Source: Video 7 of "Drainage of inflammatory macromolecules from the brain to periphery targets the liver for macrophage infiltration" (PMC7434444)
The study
The authors microinject lipopolysaccharide (LPS), a bacterial molecule that triggers inflammation, into the brain tectum of living zebrafish larvae and ask whether and how peripheral organs and immune cells respond.

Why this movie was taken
To interpret any peripheral response, they needed to know where the injected LPS itself goes. A four-day-old larva receives LPS tagged with Alexa 594 (about 1 nL at 5 ng/nL) through a fine glass capillary. The single greyscale panel shows fluorescence, with bright signal reporting tagged LPS; the genotype is not stated for this movie. It was recorded on a stereomicroscope at one frame per second, starting just before injection (given as about 4 s in the related analysis); this file has about 10 s between frames. The printed clock runs from 00:00 to 50:34 min. Scale bar 100 µm. Fixed labels mark hbv (hindbrain ventricle), spinal canal, blec (brain lymphatic endothelial cells), FL (facial lymphatics) and pronephros, which the authors use as a proxy for general circulation. Unlabelled arrowheads mark other positions to watch.

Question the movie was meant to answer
After injection into the tectum, does the LPS signal stay where it was placed or change its distribution, and if so, where and on what timescale?

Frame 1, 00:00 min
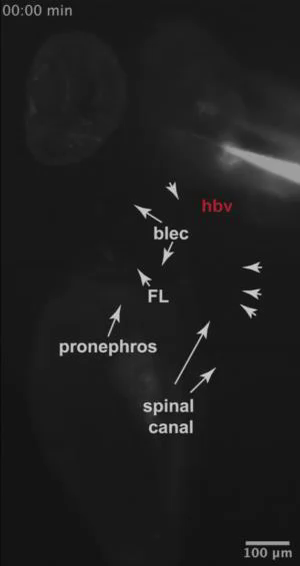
The four-day-old larval brain is a fluid-filled organ with several possible exits, and the tagged LPS has not yet reached any of the labelled ones. The tectum lies over the midbrain, close to ventricles whose cerebrospinal fluid is continuous with the hindbrain ventricle and the central canal of the spinal cord. From other work, beating cilia, heartbeat and body movements stir this fluid. Endothelial tight junctions, already maturing at this age, restrict passage between brain and blood. In the meninges, brain lymphatic endothelial cells (blecs) take up macromolecules by endocytosis as isolated scavenger cells, whereas facial lymphatics are true vessels that return fluid to the veins. The pronephros receives blood, so signal there would suggest that LPS, or at least its dye, has entered the circulation.

The experiment asks whether a nanolitre placed in the tectum stays in the tissue or escapes by these routes. At this baseline the LPS is essentially all inside the capillary, whose tip is at the tectum; the faint halo around it is probably scattered light or slight leakage. The hindbrain ventricle, spinal canal, blec, facial lymphatic and pronephros positions are dark, and the eye and trunk show only weak background, probably autofluorescence, so later signal at those sites can be attributed to the injection.

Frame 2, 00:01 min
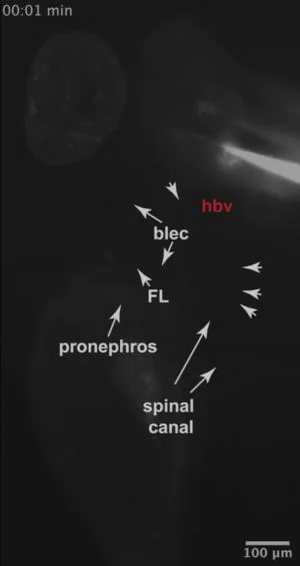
The larval brain has still not received the LPS dose: the tagged LPS remains in the capillary at the tectum, and the hindbrain ventricle, spinal canal, blec, facial lymphatic and pronephros positions are as dark as before. The halo around the tip neither grows nor spreads along the ventricle. That fits scattered light or, at most, slight leakage too slow to register over this one-second interval, and it gives no sign that cerebrospinal fluid is already carrying material away. The weak background of the eye and trunk is also steady, which supports the earlier reading of it as probable autofluorescence. One second is too short to exclude a slow leak, but it confirms a stable baseline just before the pressure pulse.

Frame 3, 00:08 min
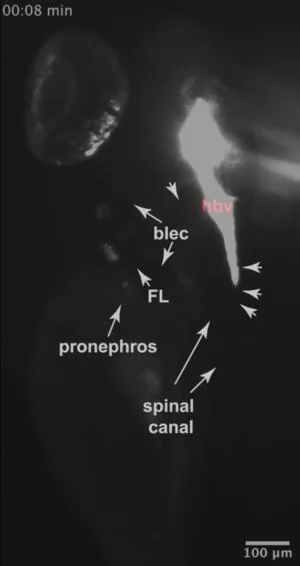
The injected LPS has already left the tectum as a local deposit and entered the brain's ventricular fluid. Within seven seconds the tagged LPS fills a broad midbrain cavity, continues through the hindbrain ventricle and narrows to a tip between the upper and middle of the three caudal arrowheads, roughly 300 µm from the injection site. Its sharp, tapering outline matches a fluid-filled lumen bounded by neuroepithelium, rather than a cloud soaking into tissue. Diffusion alone would move LPS only tens of micrometres in this time, so the injection pressure probably drove it by bulk flow through connected cerebrospinal fluid, with cilia and pulsation at most helping.

The spinal canal stays dark beyond the tip, and the blec and facial lymphatic positions show no clear signal. The eye rim, two small structures in the ear and a compact spot beside the pronephros position all light up at the same instant. That is too fast for uptake or passage through blood, so reflective iridophores and otoliths are probably scattering light from the intense ventricular source. The spot must not be read as LPS reaching the kidney.

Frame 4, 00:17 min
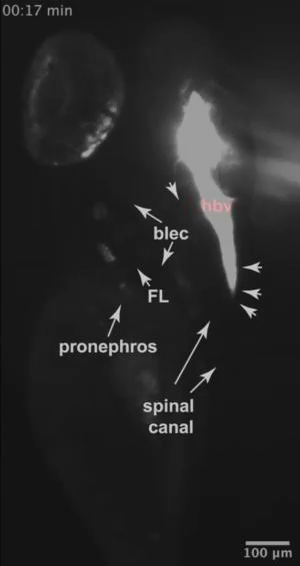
The LPS has passed from fast filling into slow spreading within the ventricles. Its leading edges creep only about 15 µm in nine seconds, caudally to about the middle caudal arrowhead and rostrally by a similar distance, after LPS covered about 300 µm in the first few seconds. This slowing fits the end of the pressure pulse. The capillary now looks dimmer and more diffuse, so it is probably emptied or being withdrawn. The remaining advance is small enough for diffusion, helped by ciliary and pulsatile stirring of the cerebrospinal fluid, to explain it. The caudal taper also fills out slightly, and its edges remain sharp, so the neuroepithelium is still confining most of the LPS to the lumen. The core is saturated, which hides any dilution there.

The spinal canal, blec and facial lymphatic positions remain without clear signal. The reflective structures in the eye rim and ear, and the spot beside the pronephros position, stay close to the brightness they reached at injection. That favours scattered light over progressive LPS uptake.

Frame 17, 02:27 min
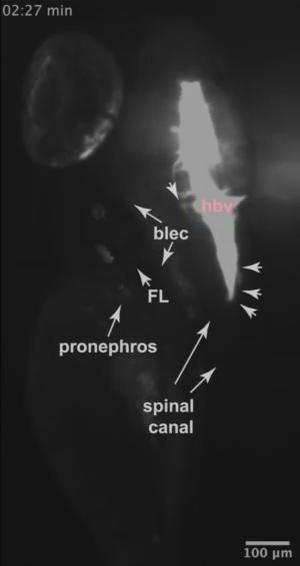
The LPS is redistributing within the brain's ventricular system rather than draining down the spinal canal. Over about two minutes it extends rostrally along the midline and fills the hindbrain ventricle more broadly, including a pointed lateral corner that probably marks its lateral recess. The bulge at the injection site narrows meanwhile, so material deposited there is probably being levelled out by pressure relaxation, cerebrospinal fluid mixing and diffusion. Most of this change occurs in the first minute.

The caudal tip gains only about 20 µm. Free diffusion could carry it farther in this time, so the lumen probably narrows sharply or ends here, or LPS beyond the tip is too dilute to detect.

Beside the hindbrain ventricle, fine strands emerge near the rostral arrowhead within the first minute and then persist. They could be LPS in narrow ventricular folds, between neuroepithelial cells or along vessels; this view cannot distinguish these. The blec, facial lymphatic and pronephros positions still show no convincing accumulation.

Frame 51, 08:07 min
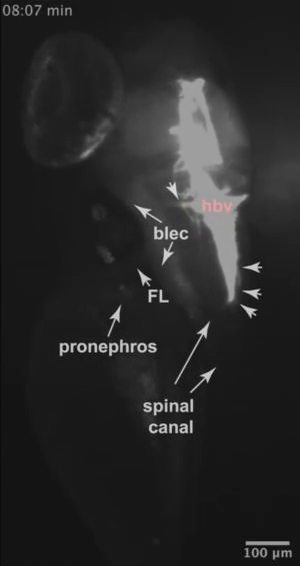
The LPS is leaving the filled ventricles slowly and sideways into their surroundings, while caudal flow has almost stalled. From about the third or fourth minute, a dim patch opens and enlarges inside the midbrain lumen, showing that LPS there has fallen below saturation, probably through mixing and loss into adjacent tissue, though bleaching could add. The lumen's edges stay bright, perhaps because LPS sticks to the neuroepithelium or lies in a thicker fluid layer there.

Beside the hindbrain ventricle, the strand at the rostral arrowhead extends laterally, and new fine strands appear caudal to it by about seven minutes. This gradual growth favours seepage along preformed narrow spaces or cell processes over the injection jet. Tissue between the hindbrain and ear also brightens faintly, while the otic vesicle stays dark and its otoliths do not brighten, so scattered light alone is a weaker explanation.

The caudal tip barely advances, and the spinal canal, facial lymphatic and pronephros positions show no clear arrival. The haze near the blecs lacks discrete cells, so uptake is not yet demonstrated.

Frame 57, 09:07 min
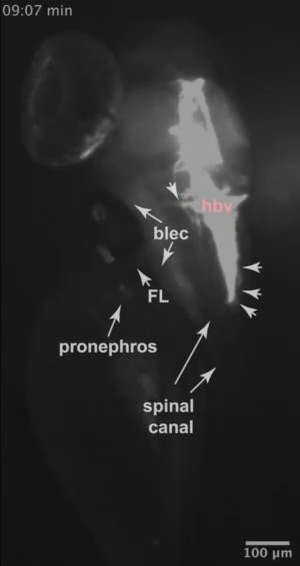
The LPS stays in a slow, near-steady phase: the ventricles act as a reservoir whose outline is essentially unchanged over this minute. The dim patch in the midbrain lumen persists and at most widens marginally, so dilution or loss there is gradual. Saturation elsewhere could still hide a falling concentration.

The caudal tip stays beside the lowest caudal arrowheads, and the spinal canal beyond it remains dark. This supports a narrow or poorly exchanging passage into the canal, though a dilute fraction could be passing undetected. The fine strands beside the hindbrain ventricle keep their positions without clear lengthening, which fits LPS held in fixed narrow spaces or along cell processes better than in migrating cells, but does not identify them.

The haze near the blecs still does not resolve into discrete cells, and the facial lymphatic and pronephros positions show no convincing gain. Nine minutes after injection, uptake by blecs and entry into blood therefore remain undemonstrated, at least at this sensitivity.

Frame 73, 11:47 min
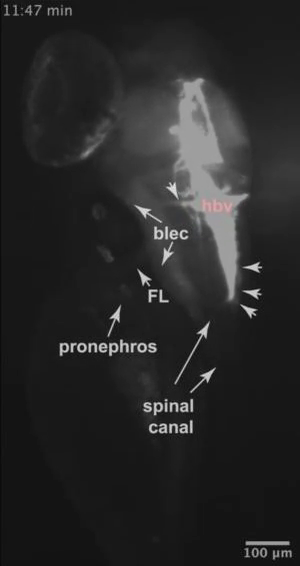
The ventricular reservoir keeps losing tagged LPS slowly, while more of it enters one of the fine strands beside the hindbrain ventricle. The sub-saturated patch in the midbrain lumen enlarges gradually, leaving a thin bright rim along one wall. The saturated caudal tip also thins and draws back very slightly instead of advancing. Together these favour a falling LPS concentration, probably from dilution and movement into surrounding tissue, with bleaching still possible; they do not suggest active pumping into the spinal canal.

The strand just caudal to the rostral arrowhead brightens to about twice its earlier contrast but barely lengthens, so LPS is filling a space it had already entered. The strands outlining a dark block of tissue near the arrowhead hold their positions. Such stable outlines fit LPS in preformed clefts, ventricular folds or perivascular spaces better than motile cells. The faint glow in the flanking tectum could be LPS that has entered the tissue, but scattered light from the lumen cannot be excluded.

The blec haze remains diffuse, and the facial lymphatic, pronephros and spinal canal positions show no convincing gain, so export to the periphery is still undetected.

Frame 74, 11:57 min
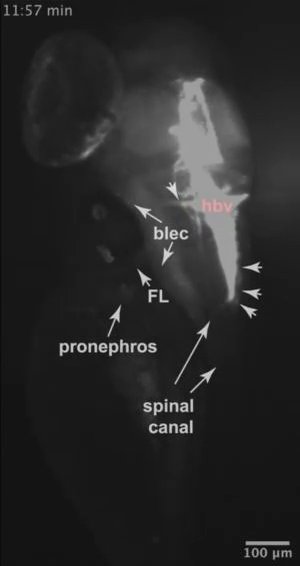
The ventricular system did not visibly change over these ten seconds: the LPS keeps the same outline in the midbrain and hindbrain lumens, the sub-saturated midbrain patch is no larger, and the caudal tip has not moved. The injection drove LPS about 300 µm in less time than this, so the pressure-driven phase is clearly over, and what remains is exchange and loss slow enough to show only over minutes. Cerebrospinal fluid may still be circulating inside the lumen, because saturated, evenly mixed dye would not reveal it.

The strands beside the hindbrain ventricle are unchanged, but ten seconds is too short to separate fixed clefts from slow-moving cells. The blec haze remains diffuse, and the spinal canal, facial lymphatic and pronephros positions show no gain, so there is still no sign of a sudden release into the periphery.

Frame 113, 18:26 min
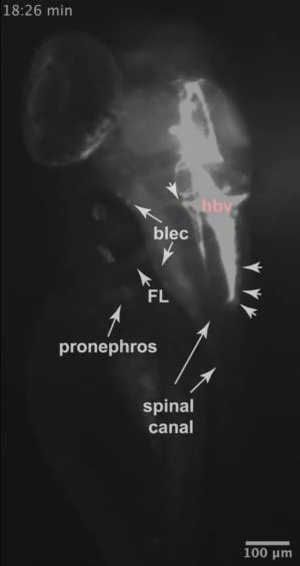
The LPS is now moving along a narrow path on the ventral side of the hindbrain ventricle, while the main reservoir keeps thinning. From about 13–15 minutes the fine strand running caudally there brightens and lengthens, reaching roughly 85 µm farther by 18 minutes. Its steady growth along one line suggests LPS entering a preformed space, such as the ventricle's deep floor or a perivascular cleft, though accumulation along cell processes is also possible.

The midbrain lumen's dim patch enlarges and the caudal taper narrows slightly, consistent with continuing dilution and loss. At the rostral blec position, small spots emerge from the haze, and fainter ones begin along the hindbrain's edge nearer the caudal blec position. They may be the first sign of scavenging, but they are too weak to identify as cells.

A broad, very faint patch also begins to appear at the pronephros position. It is more extended than the compact spot that lit at injection, so it could be a first trace of LPS or its dye arriving by blood, although the change is still close to the background. The facial lymphatic position shows only faint diffuse brightening next to the brain's haze, and the spinal canal positions are still dark.

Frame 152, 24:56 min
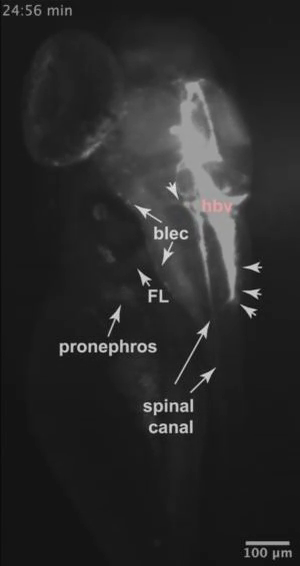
The LPS is opening a second caudal route, now aimed at the spinal canal. The narrow strand ventral to the hindbrain ventricle steadily thickens, brightens and extends roughly 55–75 µm in six and a half minutes, and its faintest end now reaches about the first labelled spinal canal position. This makes me revise my view that the blunt ventricular taper is the doorway to the canal: the taper lies dorsally and does not advance, whereas the strand lies where the ventricle's floor should lead into the central canal. A perivascular or meningeal cleft remains possible. The slow advance suits diffusion or weak cerebrospinal fluid flow, retarded if LPS sticks to the walls, which its slightly beaded look may reflect.

The main taper narrows and the midbrain lumen thins modestly, so the reservoir is giving up LPS as the strand fills.

At the rostral blec position the small spots stand out more, and faint puncta are now detectable near the caudal blec position too. Both fit early scavenging, without proving uptake. The pronephros patch is slightly but measurably clearer than before, which supports slow entry of LPS or its dye into blood. Near the facial lymphatic position, brightening stays diffuse and no vessel is resolved.

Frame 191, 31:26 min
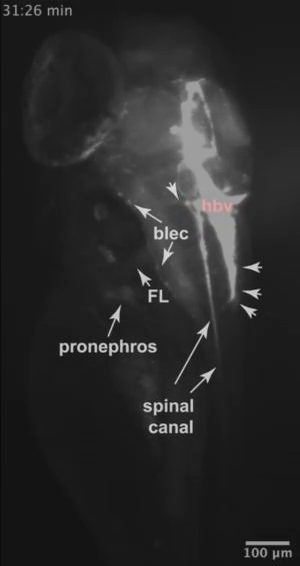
The LPS has now entered the spinal canal, so the brain's ventricular fluid is delivering it to the trunk. The strand's tip passes the first spinal canal position within the first few minutes and comes close to the second by 31 minutes, gaining roughly 100–115 µm as a straight, thin line. This strongly supports the strand as the ventricle's route into the central canal. The advance is about one and a half times that of the previous interval, although the rising signal may simply cross the detection threshold farther along. In zebrafish embryos, motile cilia drive bidirectional flow of micrometres per second in the canal with no net flow, yet 20 nm beads take about two hours to travel its 2 mm length (PMC6989091). That is roughly 17 µm per minute, close to this front's pace, so cilia-assisted dispersion is sufficient to explain it; LPS sticking to the walls or the Reissner fibre is also possible.

The midbrain lumen keeps thinning. Spots at the rostral blec position stay in place and more than double in contrast, and puncta near the caudal position strengthen in parallel. Accumulation at fixed points fits resident scavenger cells better than passing haze, but no marker proves uptake. The pronephros patch also gains further, consistent with slow entry into blood. The facial lymphatic position still shows only diffuse signal.

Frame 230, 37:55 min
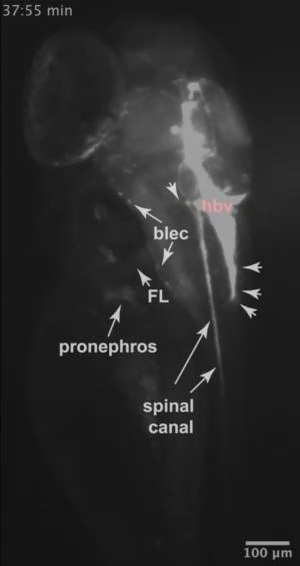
The ventricular LPS keeps feeding the spinal canal, and the filled stretch now passes the second canal position. The thin line both brightens along the part already filled and gains roughly 80-100 µm at its fading tip. This is similar to or slightly slower than in the previous interval, so the apparent acceleration does not continue. A gradually fading front suits dispersive spread in the canal, by diffusion plus stirring by cilia and body movement, better than one-way flushing.

Meanwhile the midbrain loses LPS: the rim along one wall of the lumen thins and breaks into beads, while the hindbrain core stays saturated. Since the canal brightens as the midbrain dims, bleaching alone cannot explain the change. The fading rim also weakens my suggestion that LPS is stuck firmly to that wall.

The puncta at both blec positions stay in place and keep gaining contrast, as expected of scavenging cells, though uptake is unproven. The pronephros patch rises again while the reflective otoliths in the ear do not. Scattered ventricular light should have changed both together, so LPS or its dye reaching the kidney by blood is now the better explanation. The facial lymphatics show no clear gain.

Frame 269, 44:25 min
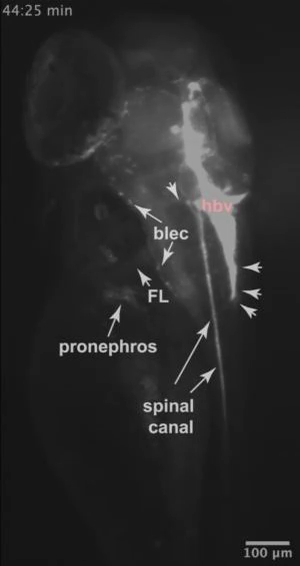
The spinal canal keeps filling from the ventricles at a nearly steady pace. The detectable tip gains roughly 85-105 µm in six and a half minutes, about as much as in the previous interval, while the stretch around the second canal position brightens and the tip still fades out gradually. Simple diffusion from a constant source should slow, so ciliary stirring, rising input from upstream or a slight net current probably helps it along. The ventral strand upstream, beside the hindbrain, is meanwhile a little dimmer, so the canal's LPS is being passed caudally as well as resupplied.

The hindbrain core stays saturated, so a large reserve remains, although the beaded midbrain rim fades a little more.

Along the brain's edge, the puncta at the rostral and caudal blec positions hold fixed places and brighten further. Discrete, stationary, accumulating dots at both sites fit endocytosis by scavenging blecs better than diffuse leakage, and in earlier work blecs took up protein tracer injected into the hindbrain ventricle (PMC5457137), but no cell marker confirms it here. The pronephros patch continues to gain, which supports slow entry of LPS or its dye into the circulation. The facial lymphatics show no clear gain.

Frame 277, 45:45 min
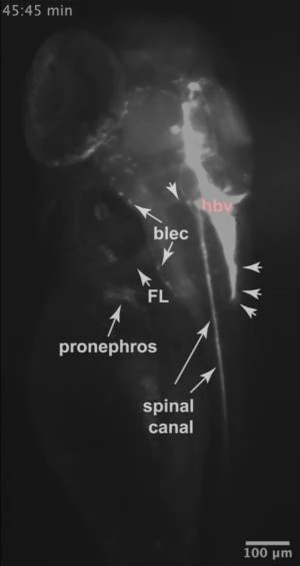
The LPS distribution did not visibly change over these 80 seconds, so the ventricles and spinal canal remain in the slow exchange phase. The hindbrain core stays saturated, and the canal still carries a continuous line that fades out beyond the second canal position. At the previous rate its tip should gain only about 20 µm, too little to separate from the gradual fading of the front, so this interval cannot show whether the pace has changed. The absence of any jump argues against a sudden flush down the canal by body movement during this interval.

The puncta at both blec positions hold their places and do not brighten measurably. That fits LPS held in stationary scavenger cells, but 80 seconds is too short to exclude slowly migrating macrophages or trapped aggregates. The pronephros patch keeps the level it has built up, and at its slow earlier rate no gain would be expected to show here. The facial lymphatics are unchanged.

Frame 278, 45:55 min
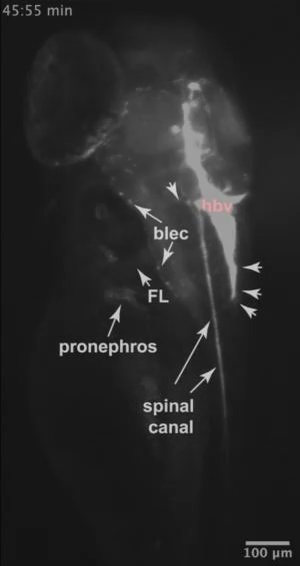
The tagged LPS did not visibly redistribute over these ten seconds. The hindbrain ventricle remains a saturated reservoir, and the spinal canal holds the same graded line, fading beyond the second canal position. At the recent rate of spread, the canal front should gain only 2–3 µm in this time, so its apparent stillness is expected and does not mean transport has stopped.

A small patch of the midbrain lumen falls just below saturation, but the eye, brain and trunk all dim by a few percent at the same moment. The patch therefore reflects imaging and is not a new loss of LPS. The puncta at the blec positions keep their places, and their small dimming belongs to the same shift, so it is no sign of cells releasing or degrading LPS. The pronephros patch keeps its contrast with its surroundings, and the facial lymphatics show no gain, so there is no evidence of a pulse of LPS entering the circulation.

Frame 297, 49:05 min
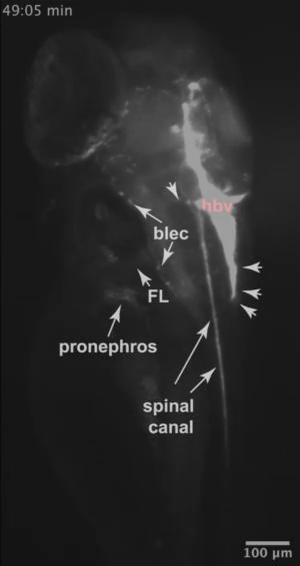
The ventricular LPS continues to load the spinal canal slowly, while the rest of its distribution is nearly steady. Over these three minutes the canal brightens beyond the second canal position, roughly doubling in contrast near its faint end, and its detectable tip gains about 30–40 µm, still fading gradually. That is close to the recent pace, so this interval shows no stop. Part of the gain may be dilute LPS already in the canal rising above detection as more arrives from behind.

The hindbrain ventricle remains a saturated source with an unchanged outline, so any fall in its concentration is hidden. The puncta near both blec positions neither travel nor clearly brighten. Their stillness makes actively roaming macrophages less likely and fits LPS held in resident scavenger cells, though trapped aggregates would look the same. The pronephros patch persists with little further gain in three minutes, and the facial lymphatics show no clear gain, so any export to blood continues only slowly.

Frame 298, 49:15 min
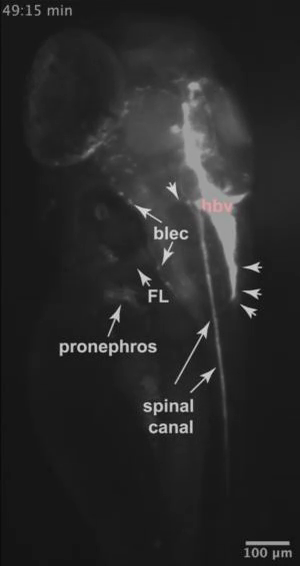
The tagged LPS did not measurably redistribute over these ten seconds: the hindbrain ventricle keeps its saturated outline, and the midbrain rim, lateral strands and filled spinal canal keep their positions. The faintest end of the canal line can be followed somewhat farther, but at the recent pace the front should gain only 2–3 µm. The eye and brain also brighten slightly at the same moment, so an imaging shift probably reveals dilute LPS already in the canal, rather than a sudden pulse of cerebrospinal fluid. The multi-minute filling of the canal still stands.

The puncta do not move, which remains compatible with LPS held in resident scavenger cells. The facial lymphatics and pronephros show no gain beyond that shared shift, so this interval adds no evidence of further entry into lymph or blood.

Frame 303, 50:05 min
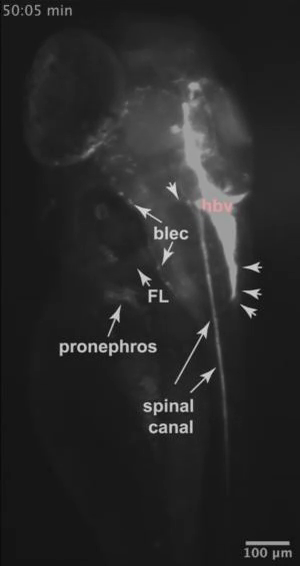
The tagged LPS did not measurably redistribute over these 50 seconds, so the ventricles and spinal canal remain in slow exchange. At the recent pace the canal front would gain only about 10–15 µm, which its gradual fade would hide. Small bright beads along the upper canal line keep their positions, as they have since they first appeared. Free aggregates in fluid moving at micrometres per second, as reported in zebrafish embryos (PMC6989091), should have shifted visibly. The beads are therefore probably LPS held on the canal wall or trapped locally, which would help explain the slow front, though local widening of the canal or shading by overlying tissue could also bead the line.

The puncta at both blec positions also stay put, still consistent with resident scavenger cells but unproven.

The pronephros patch is steady over this interval but now stands well clear of its surroundings at a site that was dark at baseline. Low-level entry of LPS or its dye into the circulation remains the likeliest reading. The facial lymphatics still show no clear signal.

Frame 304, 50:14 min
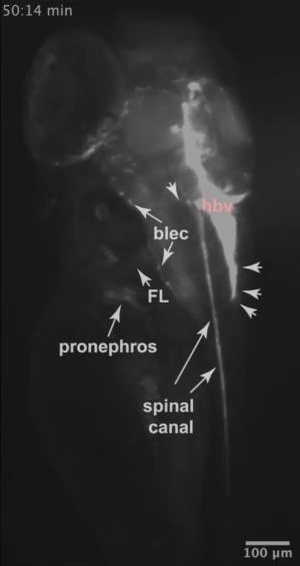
The tagged LPS did not visibly redistribute over these nine seconds. The hindbrain ventricle is still a saturated reservoir, and the spinal canal holds the same beaded line, fading well beyond the second canal position. At the recent pace the canal front would gain only about 2 µm, so its stillness sets no new limit on transport. The contrast with the start is informative, though: a similar interval then carried LPS about 300 µm under injection pressure, whereas redistribution now takes minutes.

The puncta at the rostral blec position keep their spacing and brightness, as expected if resident scavenger cells hold LPS in endocytic compartments, but trapped aggregates would look the same. The pronephros patch is also unchanged apart from a slight brightening shared with the eye and brain. That fits a slow gain of LPS or its dye from blood rather than a sudden release. The facial lymphatics still show no clear signal.

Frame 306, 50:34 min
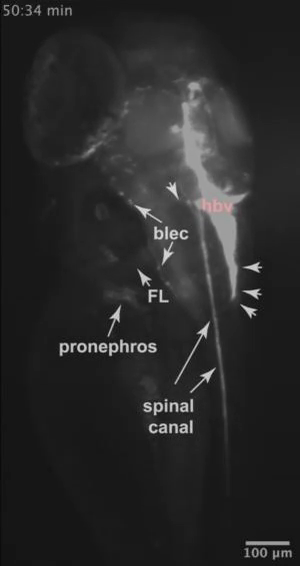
The tagged LPS did not visibly redistribute over these last 20 seconds. The hindbrain ventricle stays saturated, and the spinal canal line, the puncta at both blec positions and the pronephros patch keep their places and brightness.

Across the movie, LPS does not stay in the tectum. Injection pressure drives it through the ventricles within seconds. It then reaches the spinal canal over roughly 25–30 minutes along a narrow ventral path and spreads along it with a graded front at a nearly steady 15 µm or so per minute, probably by diffusion and cerebrospinal fluid stirring. Stationary puncta emerge along the brain's edge from about 15–25 minutes and brighten for the next half hour, which fits scavenging by blecs, although no cell marker confirms this.

The brain therefore still holds a large LPS reservoir when recording ends. Leak to the periphery is slow but detectable: the pronephros patch rises gradually from about 15–20 minutes while the reflective otoliths do not, which favours low-level entry into blood over scattered light. Free dye could contribute, and the facial lymphatics show only diffuse signal with no vessel resolved.

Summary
The larval brain's connected ventricles act as a reservoir that distributes injected LPS. At 00:00 the tagged LPS is still in the capillary. By 00:08, injection pressure has driven it about 300 µm through the midbrain and hindbrain ventricles, whose neuroepithelium confines most of it. Spread then becomes slow. By 08:07 the midbrain lumen shows a sub-saturated patch and fine strands flank the hindbrain. One ventral strand lengthens from about 13–15 minutes, reaches the first spinal canal position by about 24:56, has entered the canal by 31:26 and extends well beyond the second canal position by 50:34. Its graded front advances at a nearly steady 11–18 µm per minute, as fast as cilia-assisted dispersion moved small beads in the embryonic canal (PMC6989091). Meanwhile the midbrain loses signal and the hindbrain's caudal taper thins, while the hindbrain core stays saturated. Stationary puncta emerge at the rostral blec position from about 15–18 minutes and at the caudal one by about 25 minutes, then brighten severalfold, probably reflecting scavenger-cell uptake. A pronephros patch emerges from about 15–20 minutes and roughly triples in contrast by the end, which suggests slow entry into blood.

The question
The LPS does not stay in the tectum. The movie answers this clearly for the ventricles (00:00 versus 00:08, within seconds) and the spinal canal (24:56, 31:26 and 45:55, over roughly 25–30 minutes). It answers less completely for the periphery. Puncta at the blec positions (24:56, 45:55, 50:34) fit uptake over tens of minutes, but no cell marker confirms it. The pronephros patch (08:07 versus 31:26 and 50:34) supports low-level circulatory entry. Scattered light is unlikely to explain it, because the reflective otoliths dimmed slightly while the patch rose; free dye could still contribute. The facial lymphatic position brightens only diffusely, next to the brain's haze, with no resolved vessel. With one larva and no dye-only control, generality and intact LPS transport remain untested.

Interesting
The puncta and the pronephros patch rise over the same half hour. In other work, monomeric amyloid-β injected into the larval ventricle was taken up by blecs and reached the pronephros through blood, whereas oligomers were not, and removing blecs reduced the kidney signal (PMC8584359). The larval glomerulus passes molecules only below about 4–8 nm (PMC8858672), so a filtered signal here would be small LPS units or free dye rather than large aggregates. Linking the two sites is a guess. Blec and macrophage reporters, blec depletion and a dye-only control would test it.

The midbrain lumen loses one bright wall between 24:56 and 45:55, while the hindbrain core stays saturated. Clearance may differ between ventricles, or the midbrain may simply have held a thinner fluid layer. I am fairly sure of the loss, but not its cause. Unsaturated volumetric imaging with an inert dextran would test this.

The canal line is beaded, and its beads stay put from when they appear. In the study's dextran movie a thin canal line appears very soon after the ventricles fill, so the canal can be open to tracer early; that movie shows no clock, and dose and pressure may differ. LPS may bind the canal wall or Reissner fibre, slowing spread. This is a guess; compare LPS with dextran at matched volume, and in *scospondin* mutants, which lack the fibre, and in cilia mutants.

